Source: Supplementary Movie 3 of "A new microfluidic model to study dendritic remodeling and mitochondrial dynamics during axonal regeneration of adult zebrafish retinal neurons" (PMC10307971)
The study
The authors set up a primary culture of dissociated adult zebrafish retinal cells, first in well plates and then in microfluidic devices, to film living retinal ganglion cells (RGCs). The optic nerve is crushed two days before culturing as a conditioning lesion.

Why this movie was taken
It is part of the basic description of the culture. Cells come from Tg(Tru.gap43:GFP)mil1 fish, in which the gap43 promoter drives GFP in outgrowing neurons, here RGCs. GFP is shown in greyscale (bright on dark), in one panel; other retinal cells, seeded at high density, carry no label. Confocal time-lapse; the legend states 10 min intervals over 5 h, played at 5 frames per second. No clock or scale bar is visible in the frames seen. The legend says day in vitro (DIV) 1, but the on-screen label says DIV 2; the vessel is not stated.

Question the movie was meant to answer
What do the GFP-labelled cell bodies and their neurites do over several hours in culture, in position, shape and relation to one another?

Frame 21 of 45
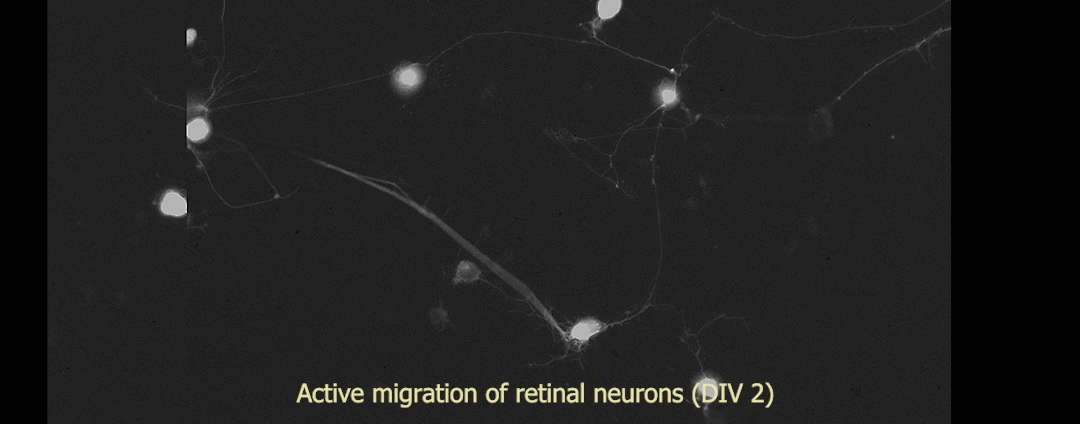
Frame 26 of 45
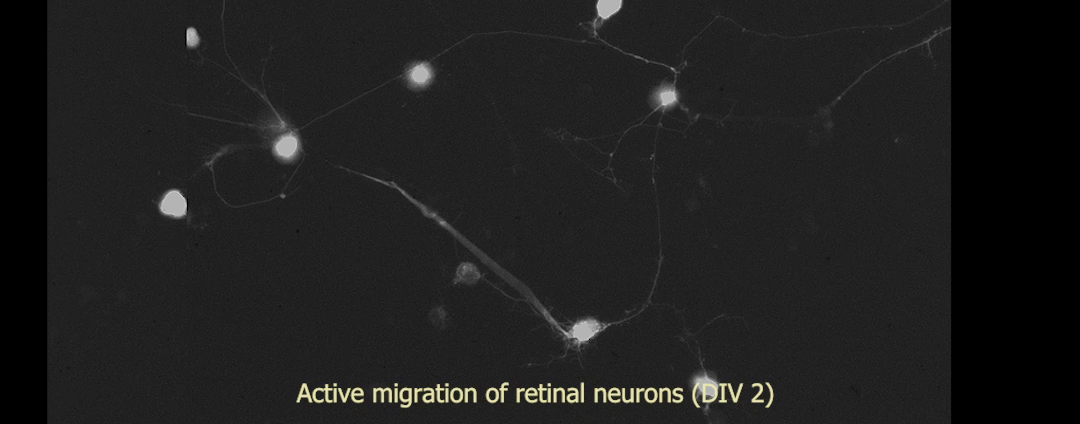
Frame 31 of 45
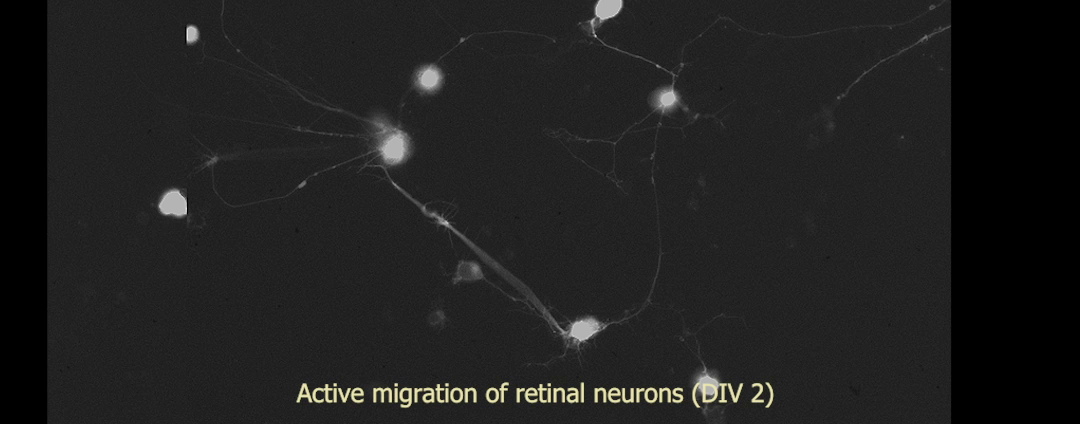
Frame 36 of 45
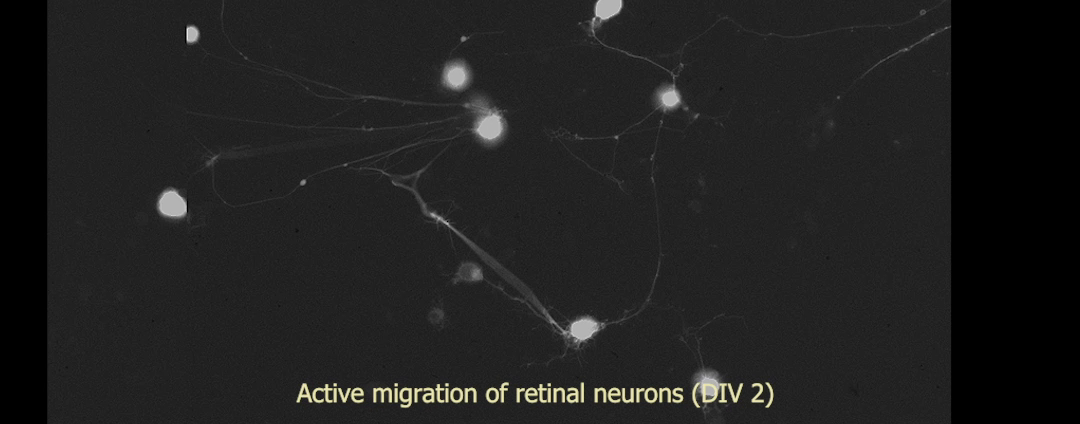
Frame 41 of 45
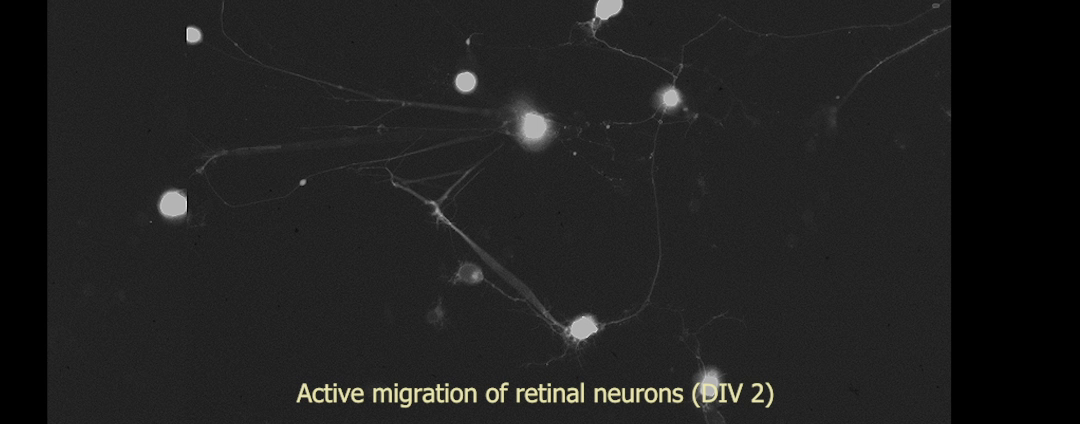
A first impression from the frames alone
Long-range soma travel with no visible leading neurite, drawing out several neurites behind it. Seen: the soma covers many of its own diameters over three steps, with only short spikes in front at 36 and a lengthening fan behind. Known: classical neuronal migration usually uses a leading process, and regeneration is usually growth-cone led. Inference: the arbor may be lengthening from its soma end, so neurites are laid down or stretched by cell-body movement. About five diameters per image is strikingly fast if images are truly 10 min apart and much less so if nine images span 5 h. A leading process out of focus or an unlabelled carrier cell could account for it.

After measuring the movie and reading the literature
Nerve cell body reverses, trailing lengthening neurites
In a dish of adult fish retina cells, one nerve cell body reversed direction and travelled about ten of its own widths with lengthening processes behind it; whether neighbours pulled it, and whether those processes grew or were only stretched, is not settled.

The tests that would settle this claim cannot be run on the movie: nobody cut a tether, measured adhesion, labelled all cells or took z-stacks. The one test that could be run, whether the trailing neurites gain material or are stretched, gave a split answer.

What is seen concerns one cell in one movie. The file has nine distinct images and the event spans four. From image 26 to 41 the cell body moves 107, 98 and 44 pixels, about ten diameters, while static neighbours move three pixels or less. The run is a reversal of an earlier leftward trip. A dim GFP-positive hub joins the body at image 11 and travels with it.

'No leading neurite' holds in two of four images. At 26 a taut process runs forward to a second cell and another cell's process tip is near; by 31 the body touches both. At 31 and 36 only short spikes are in focus ahead. At 41 the body meets a third arbor.

Behind the body, a bead on the lower neurite stays put while the part between bead and body grows from 70 to 197 pixels. I first read its rising total GFP as added material. Checking by position overturned that: the clear part beside the bead thins from 38 to 13 units per length, as stretch predicts, and the excess lies where another cell's branches overlap. The upper bundle grows from 106 to 295 pixels without thinning, but its strands also merge. So one of two neurites favours addition and neither is clean.

My preferred cause, at about 45%, is tension from neighbours on a loosely attached body. The distance to the tethered cell shrinks from 217 to 60 pixels, and the two cells step the same way in seven of eight steps. Against it, dropping the seam-biased steps weakens the correlation (p=0.07), a shortening tether should draw the cells toward each other whereas the second cell moves along with the first, and the final 142 pixels have no visible puller. Crawling, an unlabelled carrier, flow or an out-of-focus process remain possible.

None of five other movies repeats travel without a leading process; Video 4 has a slower relative with a visible bridge. The passages I read in the paper report migration and clustering from this movie, but not this geometry or its cause. Tension-led clustering is known in rat and locust cultures and retrograde axon extension in zebrafish embryos. What is left is one new example in adult fish retina. Speed is unknown: there is no scale bar and the time legend conflicts with nine images.

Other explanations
1. Active crawling of soma or companion with a short front, about 20%. For: spikes ahead in 36; motion continues past the tethers. Against: round soma, no lamella seen.
2. Carriage by the dim companion or an unlabelled cell, about 15%. For: hub attached from 11 on; a faint process in the path at 26 is gone at 31. Against: the companion trails. Not testable with this label.
3. Medium flow moving loosely attached cells, about 10%. For: the soma and the second round cell move the same way in 7 of 8 steps, including the reversal. Against: other somata stay put and the direction reverses.
4. Leading neurite out of focus, about 8% alone, possible contributor to any. For: the leading halo widens 17 > 24 px against about 17 in a static cell. Against: nothing ahead at high gain in 31 and 36.
5. Drift, stitching or swapped identity, about 2%. Static cells and registration exclude drift; loop, bead A and companion argue for one cell.

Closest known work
NEAREST: PMC3222678 (opened by passages). Rat neurons in culture: fasciculated neurites under tension drag somata together; mean speed 1.06 um/min on Matrigel, 0.61 on laminin. Same: taut links, moving somata, clustering. Differs: embryonic rat, populations on patterned surfaces.
- PMC5561127 (opened): zebrafish olfactory placode, cell bodies move passively away from anchored axon tips ('retrograde axon extension'). Same geometry as the trailing fan. Differs: embryo in vivo, compression from neighbours.
- PMC3904852 (opened): locust cultures, net neurite tension beats adhesion and cells cluster.
- PMC6783273 (opened): rat cortical cultures and model, migration and clustering.
- PMC11790904 (opened): soma translocation driven by leading-process tension.
- PMC4532915: seen in search only.
Left as new: one example in adult, injury-primed zebrafish retinal cells, with a reversal and a multi-neurite trailing fan. No new mechanism is shown.

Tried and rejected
- My first reading that the lower neurite's GFP total proved soma-end addition: withdrawn. The clear segment beside bead A thins as stretch predicts; the excess lies where other branches overlap.
- My first reading that the second cell echoes every step: wrong, 7 of 8; r=0.77, p=0.07 without seam-biased steps.
- Stage drift: rejected.
- Uniform stretch of the whole fan: not excluded; upper bundle does not thin but its strands merge.
- Absolute speed: no scale bar. With an assumed 10 um soma, 107 px is about 43 um per image: about 4 um/min at 10 min, 1.2-1.4 at 30-37 min. Inference only.
- Image 26 A-to-soma density: path uncertain, not used.

